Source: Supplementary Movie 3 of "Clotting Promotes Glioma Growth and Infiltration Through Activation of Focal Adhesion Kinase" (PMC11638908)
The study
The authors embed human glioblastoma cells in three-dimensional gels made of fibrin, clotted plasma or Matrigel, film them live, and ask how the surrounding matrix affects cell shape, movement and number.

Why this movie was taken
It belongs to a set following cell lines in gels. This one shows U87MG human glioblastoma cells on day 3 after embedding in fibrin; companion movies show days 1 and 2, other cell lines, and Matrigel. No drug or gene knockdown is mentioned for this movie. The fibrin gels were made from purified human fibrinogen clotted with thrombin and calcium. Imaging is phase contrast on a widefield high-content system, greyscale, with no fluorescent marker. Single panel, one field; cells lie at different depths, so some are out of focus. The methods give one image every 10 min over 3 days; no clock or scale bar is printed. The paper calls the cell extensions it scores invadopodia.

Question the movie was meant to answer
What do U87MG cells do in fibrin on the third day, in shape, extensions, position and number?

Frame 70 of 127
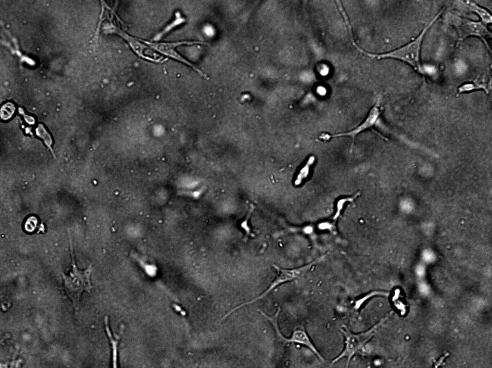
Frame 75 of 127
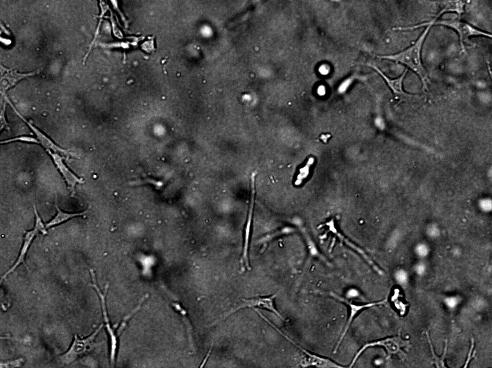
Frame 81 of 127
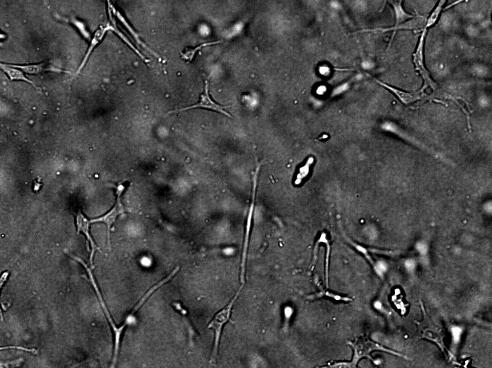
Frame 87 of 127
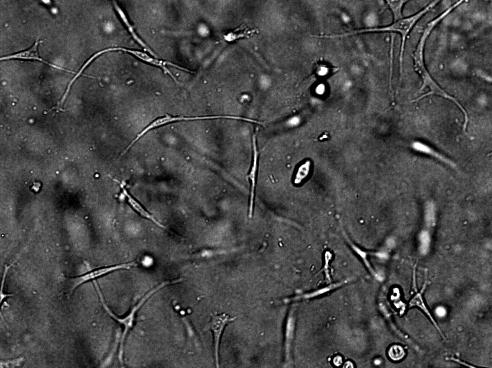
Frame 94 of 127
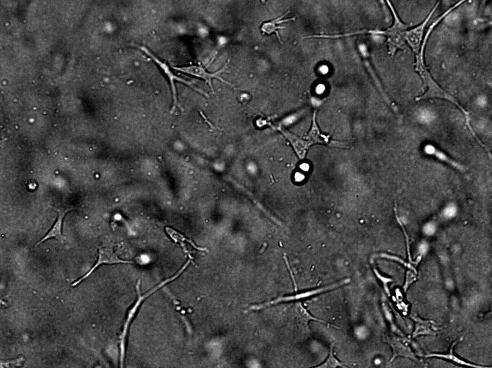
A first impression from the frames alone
A fragment torn from a migrating cell persists for hours, becomes granular, and may be carried off by a later cell. Seen: a cell with a knobbed trailing process (69-70) moves off and leaves the knob isolated (73). The fragment stays refractile and nearly fixed through about frame 105, although other cells reach or overlap it near 91-100. By 107-116 it looks like a few granules. A spindle contracts onto the site around 113-119. A round body near that site is then attached to the spiky cell and displaced (121-123), and nothing clear remains at the old site by 126. Known: migrating cells can leave cytoplasts, retraction-fibre vesicles or larger fragments, and neighbours can take up debris. Inference: the sequence could be shedding, ageing and pickup or traction of one tumour-cell fragment. The weak link is whether the round body at 121-123 is the same object.

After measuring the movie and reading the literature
One tumour cell drops debris, another collects it
In a fibrin gel, one small bright body already riding on a glioblastoma cell was left behind at the end of its tail, sat almost still for about seven hours, was turned by one passing cell, and was then carried off by another.

Tumour cells in a clot crawl through debris, and this movie shows one piece of it being moved. What it is made of, and whether it enters a cell, cannot be tested: there is no z-stack, membrane dye or DNA dye. The claim rests on one body, with one secure drop and one secure pickup.

The first reader saw a knob torn from a crawling cell, ageing in place and perhaps carried off. Tracking confirms the sequence but changes its beginning. The knob lies at the end of a long tail in frames 68-72 and is alone from 73. It moves only 1.4 px in 18 frames, while a nearby sphere has an SD near 0.5 px. A second cell reaches it at 90-96, turns it by roughly 80 degrees and leaves it in place. At 108-117 it is three-lobed but has not faded. At 117-120 a contracting cell reaches it; it rounds up and travels with that cell, 29.6 px by frame 125, with no step above about 8 px. The old site loses its bright signal by 122. The identity that the first reader doubted is therefore well supported, though this last stretch was followed with points placed by eye.

Fresh tearing does not hold. The same body already hangs on the carrier at 50-56, joins its rear at 57-62 and lies over or in it at 63-66 before trailing behind. It was cargo before it was a 'fragment'. A similar body rides another cell through division at 30-34, and a piece is left for the next carrier at 43-49. Overlapping cells and a 23.5 px jump break that link, so a three-cell relay is possible but not shown.

Other evidence limits the claim. A second body appears near a recently divided cell at 76, stretches, shifts about 20 px by 81 and then stays to the end; cells crossing it at 112-116 do not take it. So 1 of 2 bodies, and 1 of 3 clear contacts, ended in pickup. No pickup was found in the five other movies, which were only sampled or scanned, and a still body in movie 2 was never taken.

The source paper scores extensions, speed and growth; Fig. 3, Supplementary Fig. 4, the video legend and keyword searches show nothing on this. Astrocytes gathering dead cells and debris have been filmed. New here is one example in migrating glioblastoma cells in fibrin: known behaviour in a new setting.

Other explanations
1. Fragment freshly torn from the carrier at 69-73 (first reader). For: a real tail holds it until 72, and some carrier membrane may be left with it; a second body at 76 looks more like shedding. Against: the body is on that cell from about 50. About 0.15 as main origin.
2. Different particle or bleb at 121-123. For: it becomes round at 121, and other cells overlap at 117-119. Against: every frame links, the old site empties then, brightness is similar. About 0.08.
3. Body stayed at another depth. Against: no defocused disc at the old site in 122-126. About 0.03.
4. Sub-question, not exclusive: cargo was internalised and expelled. For: within or over the outline at 57-64. Against: projects from the side at 50-57 and 65-67; no z data. About 0.3.
5. Migrasome. Against: predates the tail and rides on the cell body. About 0.03.
6. Stage drift, splice or focus jump. Against: spheres and small specks stay fixed. About 0.01.

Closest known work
Nearest opened: PMC3312890 (passages read). Time-lapse of mouse astrocytes whose processes adhere to dead cells and debris, gather them to the cell body and engulf them, with ingested material apparently stored. Same: glial-type cells collecting debris by process contact. Differs: non-migrating normal astrocytes on a dish after injury. What is left as new: one filmed case in human glioblastoma cells in fibrin where a migrating cell drops the body and a later one takes it.
Also opened: PMC11119757, a glioblastoma phagocytosis review; the matched text concerns macrophages and microglia, so it does not test the point.
Abstracts only: PMC6402705, microglia travel from an injury site with debris; professional phagocytes in vivo. PMC5712531, non-professional phagocytes engulf apoptotic cells. PMC9023195 and PMC11473597, migrasomes left on retraction fibres and taken up by neighbours; made on the fibre, unlike this body. PMC12310468 and PMC10337089, reviews of apoptotic bodies.

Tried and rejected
- Drift, splice and focus artefact: rejected.
- Old body remains and 121-123 is another: rejected in this plane, site empties.
- Fresh tearing at 69-73: rejected as main origin, body on the carrier from about 50.
- Automatic search for still isolated bodies: recovers this body at 70-91 and 99-111 but loses it at 92-98 when a cell covers it. Main gave 25 still tracks, movie 2 gave 10, movie 1 gave 4, movie 6 gave 1, movies 4 and 5 gave 0. Many are small specks or the same object counted in pieces, and thresholds and frame sizes are not matched, so these are not rates. In movie 2 the body at (399,180) stays in place to the end although cells come near: against regular pickup.
- Second body in main: a cell divides at 70-72 with a bright satellite beside it; at 75 a thin process points up; at 76 a free body lies at (35,206). It stretches at 79-80 and shifts about 20 px by 81 with no cell in focus touching it, then stays near (36,186) to 127, turning granular. Cells crossing at 112-116 do not take it. Its origin between 75 and 76 is not resolved, and an out-of-focus cell pulling it is not excluded.
- Tracing to frame 1: a bright spot is on the first cell at 1-2, 10-11 and 13 but unclear at 5-9 and 12, so not claimed.

